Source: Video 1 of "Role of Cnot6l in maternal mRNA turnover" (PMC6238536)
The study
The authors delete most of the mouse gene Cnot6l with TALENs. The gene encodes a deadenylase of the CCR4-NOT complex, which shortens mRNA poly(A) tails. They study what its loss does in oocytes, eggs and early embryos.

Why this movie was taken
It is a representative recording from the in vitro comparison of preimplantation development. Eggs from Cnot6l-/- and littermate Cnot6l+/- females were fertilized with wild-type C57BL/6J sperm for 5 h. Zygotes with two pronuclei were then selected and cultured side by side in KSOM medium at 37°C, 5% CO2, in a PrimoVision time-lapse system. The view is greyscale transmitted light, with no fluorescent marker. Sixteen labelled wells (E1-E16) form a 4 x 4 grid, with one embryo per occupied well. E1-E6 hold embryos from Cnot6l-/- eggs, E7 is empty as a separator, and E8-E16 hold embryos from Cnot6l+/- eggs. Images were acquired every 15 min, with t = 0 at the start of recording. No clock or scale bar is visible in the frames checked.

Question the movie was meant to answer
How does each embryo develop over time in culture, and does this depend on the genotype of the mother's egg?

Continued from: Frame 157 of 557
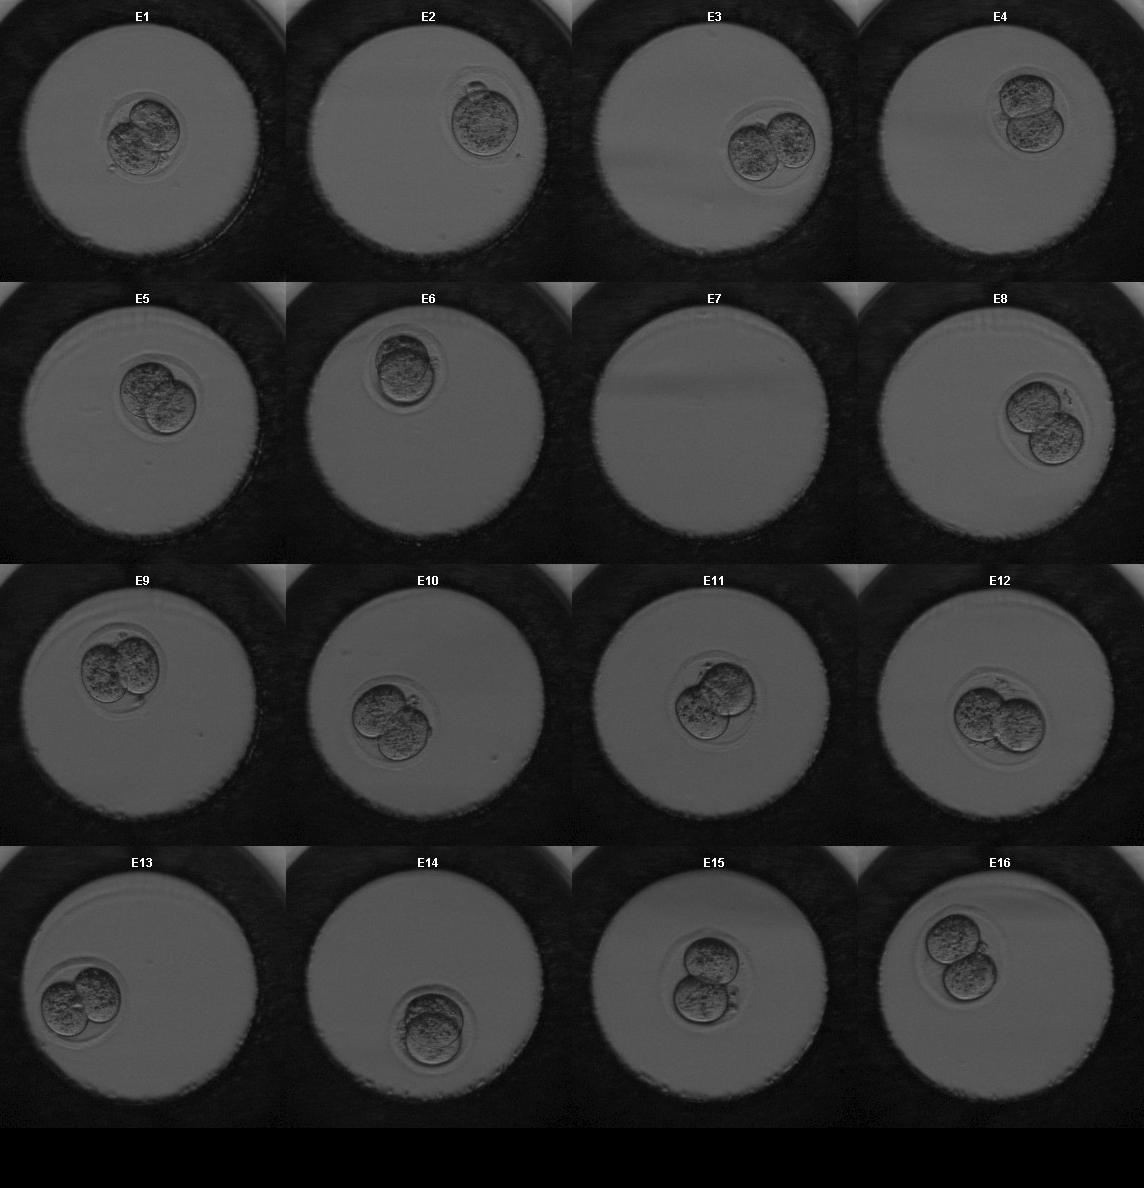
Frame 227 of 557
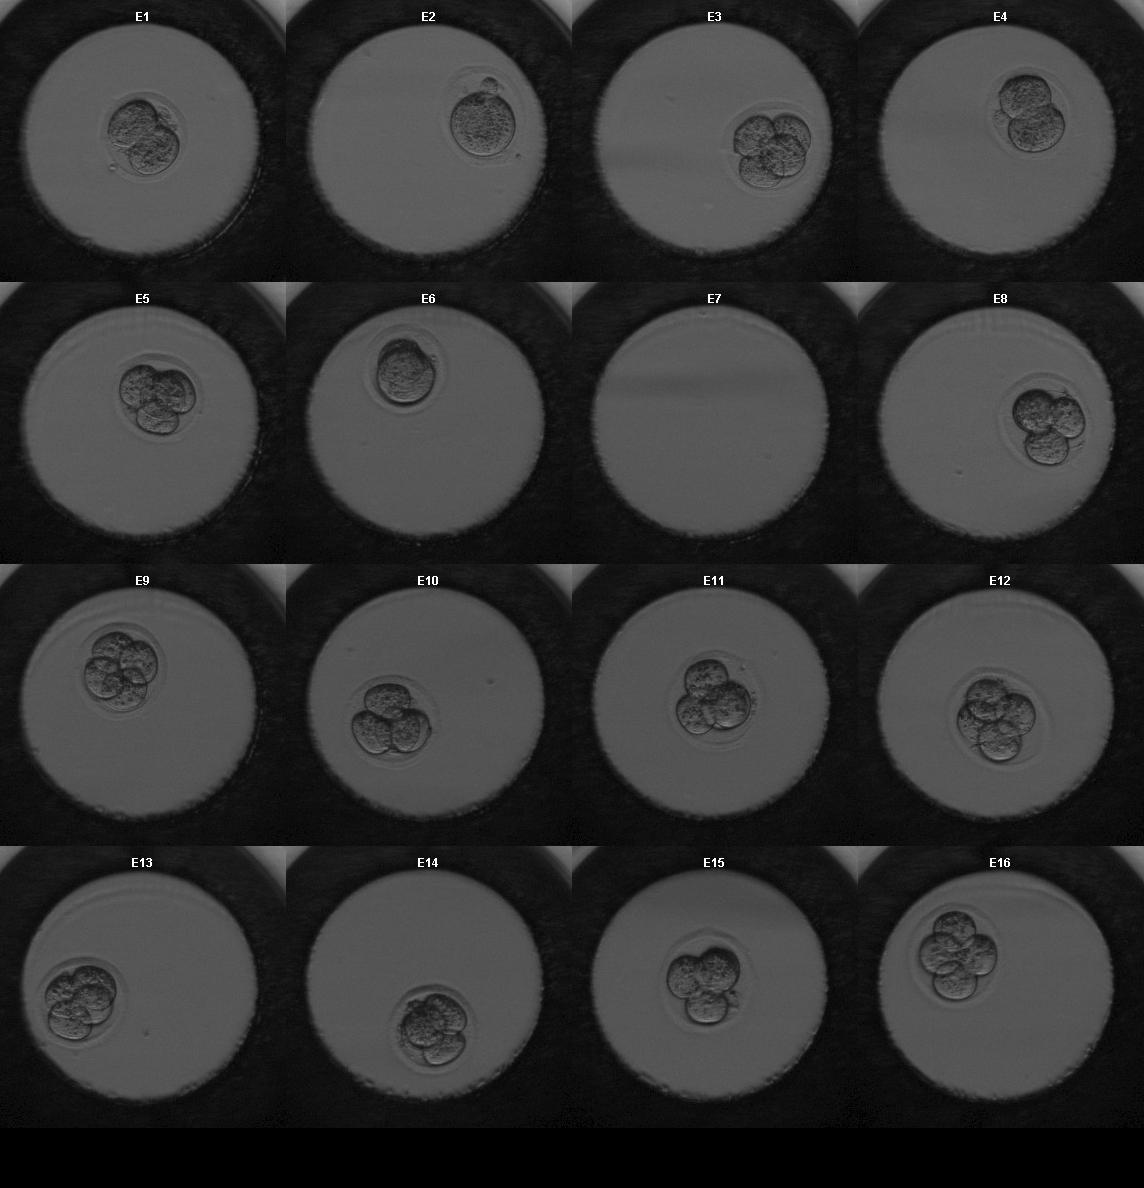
The second cleavage is now under way, and it is the first step where the groups visibly diverge, though by success rather than speed. By 56.5 h all nine embryos from Cnot6l+/- eggs have passed the two-cell stage, but of the six from Cnot6l-/- eggs only E3 and E5 have. E1, E4 and E6 still appear two-celled, and E2 remains a single intact cell, now almost certainly arrested.

Cnot6l+/- embryos leave the two-cell stage between about 44 h (E15, E16) and 52 h (E9). E5 leaves at 46 h, both blastomeres dividing together, and E3 at 49 h, so both fall inside the control spread. Sister blastomeres elsewhere enter mitosis out of step: E16 has three cells at 44 h and four by 48 h, and E12 three at 49.5 h and four by 53.5 h.

In mouse, leaving the two-cell stage requires embryonic transcription, and eggs lacking the CCR4-NOT adaptor BTG4 give embryos that arrest at two to four cells [PMC7865253]. E1, E4 and E6 may therefore be stalled because persisting maternal mRNAs disturb the handover. That is a guess; meiotic spindle errors reported for Cnot6l-/- eggs [PMC7865253], poor egg quality or culture stress could also hold them. E3 and E5 show that maternal CNOT6L is not strictly required.

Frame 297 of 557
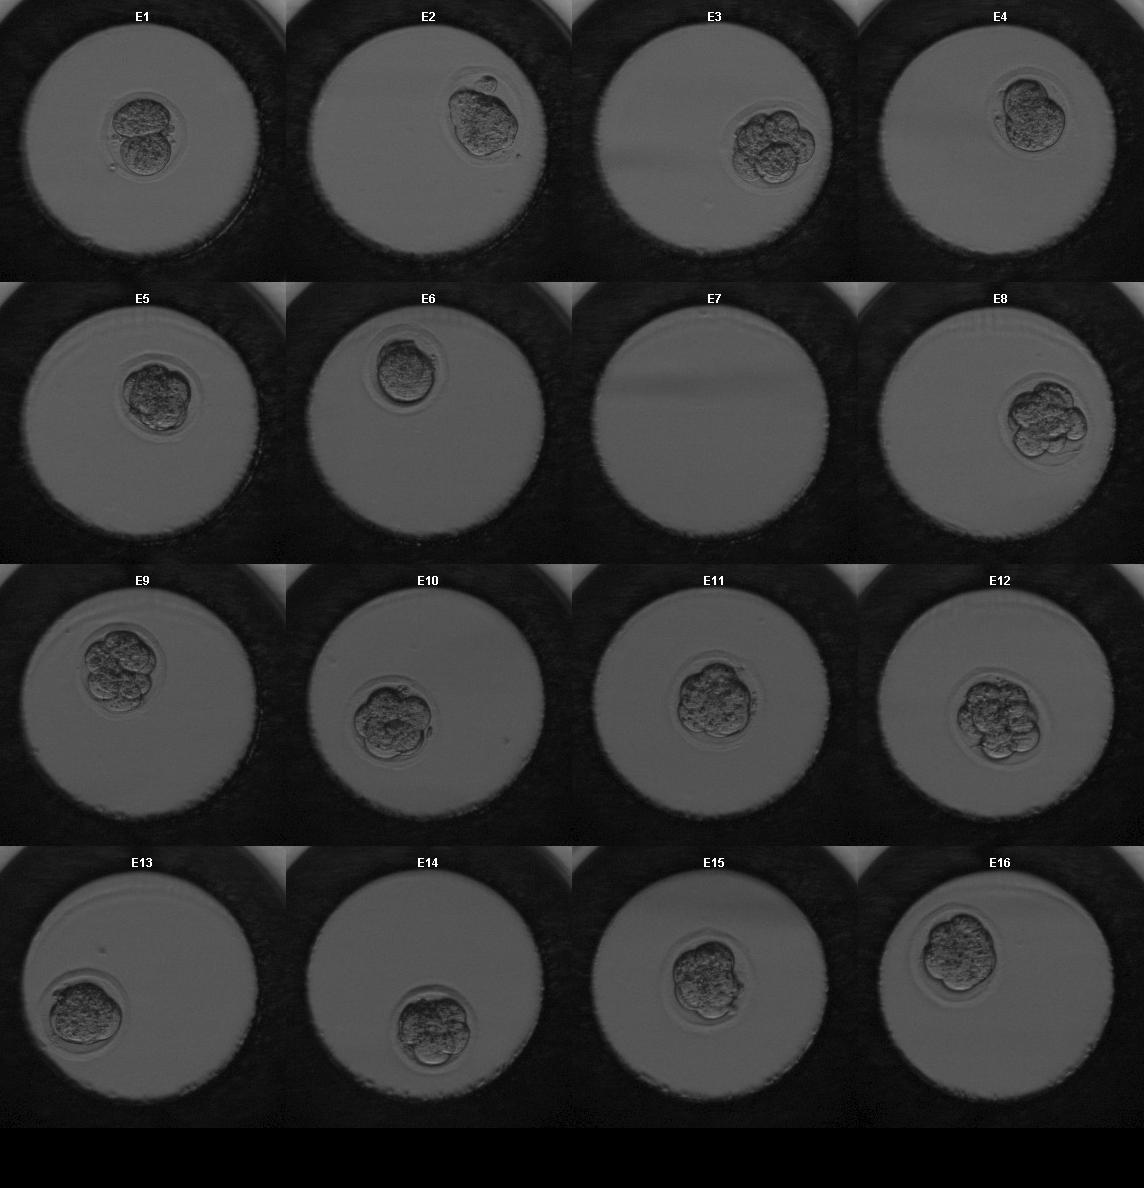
The embryos that passed the two-cell stage are now making the third round of cleavage and starting compaction, in which E-cadherin adhesion and actomyosin tension, as known from other mouse work, draw blastomeres into a morula. E13 and E15 begin dividing by about 62 h, E11 and E16 by 64 h, E10 by 66.5 h and E12 by about 68 h. E9 follows near 70 h and E8 and E14 only after 72 h. Cell borders then fade and outlines smooth, first in E13, already compact near 68-69 h, and in E11 and E16 by 74 h. E8, E9 and E12 remain lobed.

Among embryos from Cnot6l-/- eggs, E5 gains cells from about 64 h and draws together, and E3 gains cells from 68.5 h, reaching at least seven by 72 h; both keep pace with the Cnot6l+/- group. E1 stays two-celled. E4's blastomeres flatten together without evident division, possibly because adhesion matures despite stalled cleavage. E6 is still smooth, its cell number uncertain. E2 loses its round shape after 72 h, blebbing strongly on one side, which suggests cortical contraction, failed cleavage or early degeneration. The group difference persists in how many embryos proceed, while E3 and E5 again show that maternal CNOT6L is not essential for progress.

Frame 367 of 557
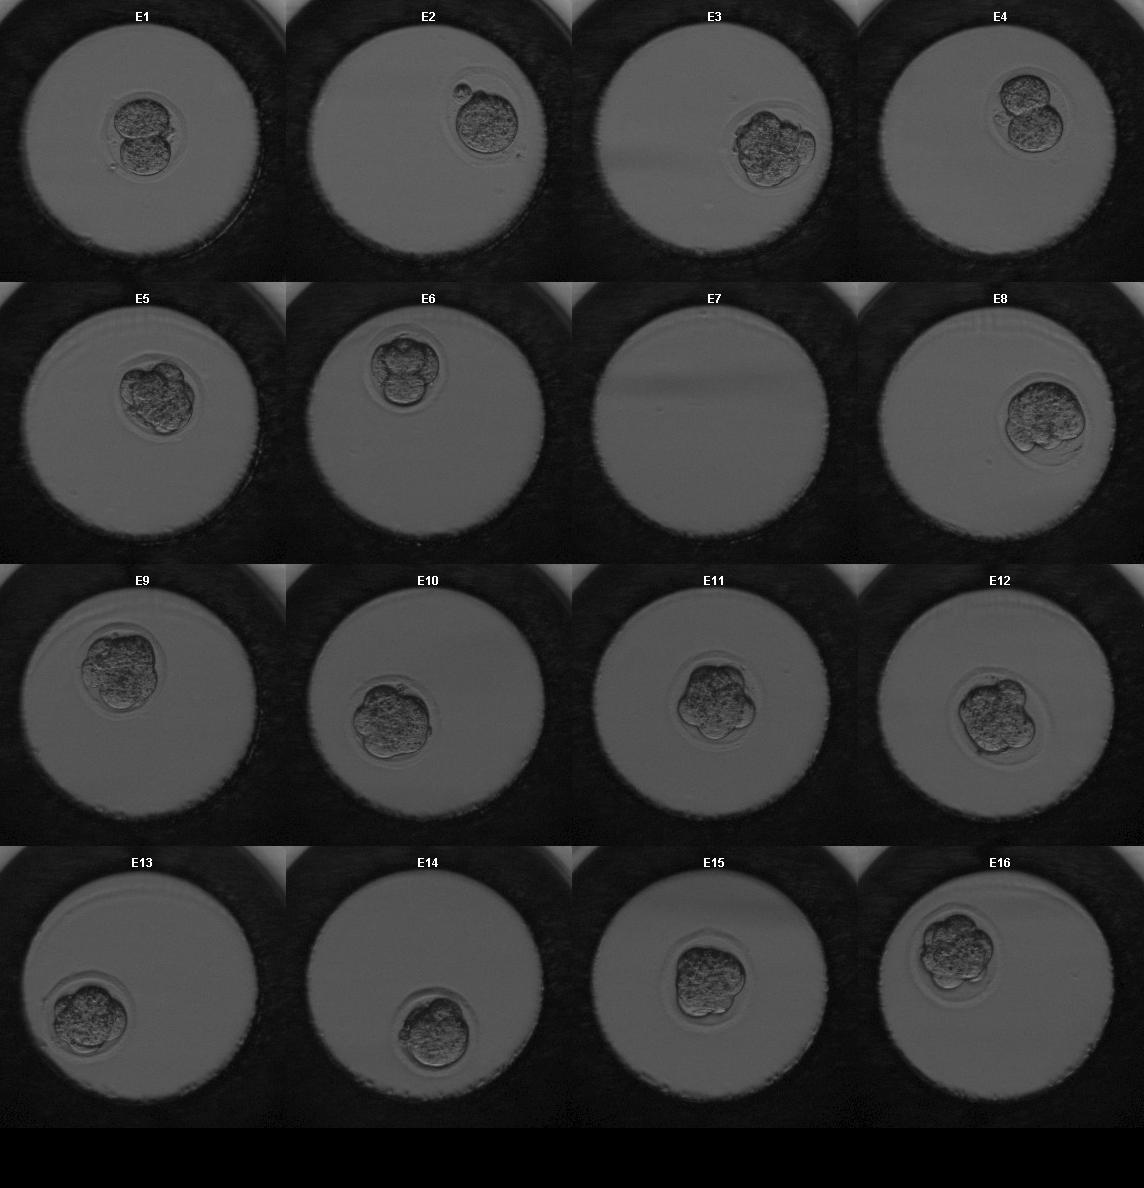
The advanced embryos are finishing compaction and probably dividing from within it. In mouse, a compacted blastomere loosens its contacts and rounds up for mitosis, then its daughters flatten back in. E12 is smooth from about 77 to 83 h, then round cells protrude at different places by 86 and 88.5 h. E15 becomes lobed from about 79.5 h and smooths by 87 h, while E16 bulges from about 78 h and only partly re-smooths. This asynchronous, largely reversible bulging favours division over failed adhesion. E8, E9 and E14 compact later, and no embryo shows a clear blastocoel by 91.5 h.

Among embryos from Cnot6l-/- eggs, E5 is smoothly compact from about 77 to 83 h and E3 by 83-85 h; E5 then becomes lobed at 83.5 h and E3 at 89.5 h, probably in the next cycle. E6 finally divides again: three cells appear at about 80.5 h and at least four by 89 h, so its two-cell block was a long delay. E1 stays two-celled. E4 relaxes into two round blastomeres, so its flattening was reversible contact without division. E2 buds off a polar-body-sized fragment at about 77.5-79 h and becomes round, suggesting an abortive, very unequal cleavage rather than the degeneration suggested earlier.

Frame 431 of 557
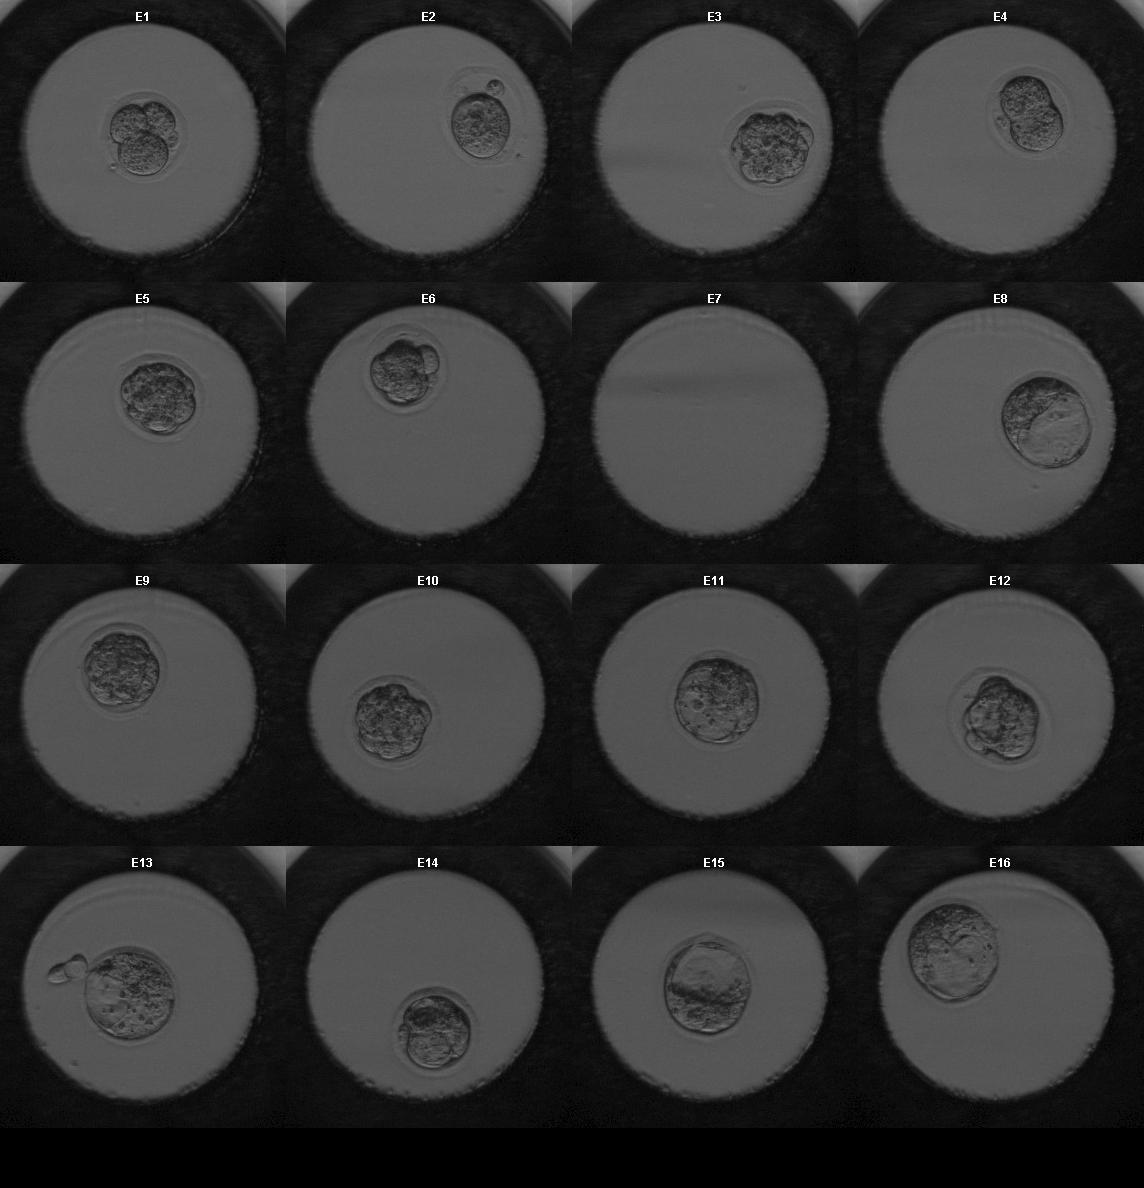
The leading embryos are becoming blastocysts, and all the clear ones come from Cnot6l+/- eggs. In mouse, the outer cells form a trophectoderm whose Na+/K+-ATPase drives ions inward. Water follows, and tight junctions hold the fluid. Clear cavities appear in E8 by about 101 h, in E13 and E15 by 102 h, in E16 by 103 h and in E11 by 105 h, and these embryos swell until their zonae thin. E12 leaves a cell protruding from about 98 h but draws it back by 103 h and opens a cavity at about 105 h. E14 may be starting. A small lobe lies outside E13 from about 106 h and two by 107.5 h, suggesting early hatching through a zona breach, though extruded cells are possible. E9 and E10 remain morula-like.

Among embryos from Cnot6l-/- eggs, E3 and E5 gain finer cell outlines but no clear cavity. E1 finally divides: its upper blastomere splits at about 103 h, so its two-cell block was not absolute. E6 compacts its few cells into a smooth mass, then separates into at least five lobes at 103-104.5 h, probably a third round of cleavage, and partly draws together again. E4 flattens again without evident cleavage, and E2 stays single-celled. Maternal CNOT6L loss could explain this lag, but E9 and E10 show that slow development is not confined to it.

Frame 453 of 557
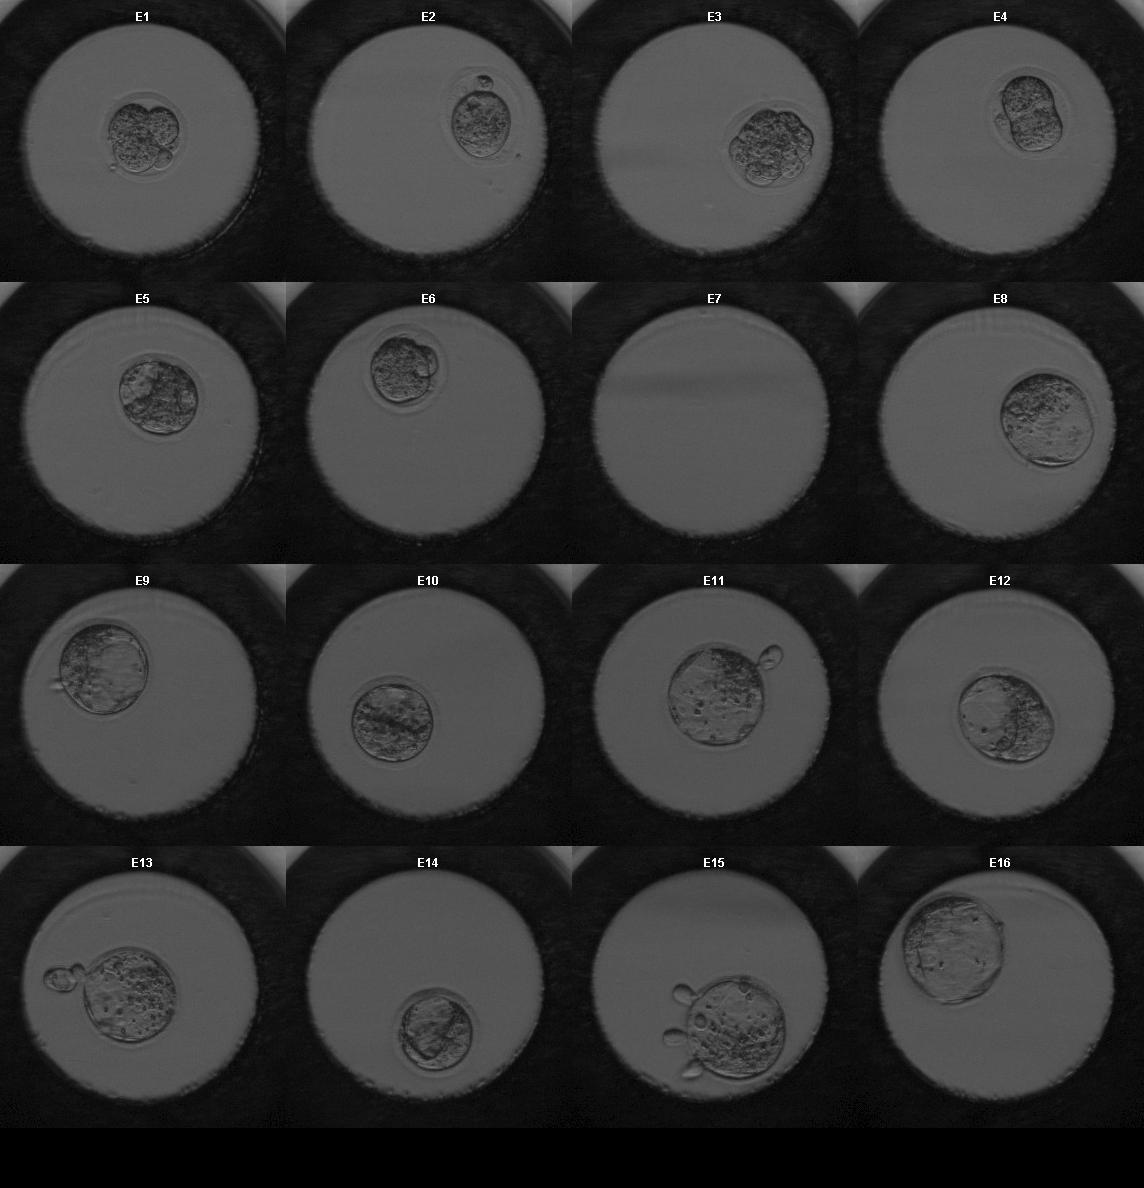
Blastocyst formation is spreading through the Cnot6l+/- group, and new cavities prove unstable. E9, which lagged as a morula, opens a cavity by about 109 h that fills most of the embryo by 113 h, probably through the ion-driven water influx described before. E12's first cavity shrinks away near 108.5 h while cells bulge out, then reopens from about 109 h and keeps expanding, so its seal is re-made. E8 contracts and E14 loses its first small cavity within the same 15 min interval, just before 109 h. Leaky young junctions are likely, but a shared disturbance of the culture is possible. E8 has re-expanded by about 111 h, E14 regains a small cavity by 110 h, and E10 opens one by about 113 h, so all nine have now cavitated.

In the expanded embryos, trophectoderm appears to push through the zona: a lobe emerges from E15 by 110 h, with several by 113 h, one from E11 by 111-112 h and one from E9 by 113 h. Their growth during swelling, and the persistence of E13's lobes, favours pressure-driven early hatching over extruded cells.

Among embryos from Cnot6l-/- eggs, E5 opens its first clear cavity by about 113 h, while E3 stays lobed. E1 and its small bud, E4 and E6 remain far behind, and E2 is uncleaved. Maternal CNOT6L loss may therefore delay development without always preventing cavitation.

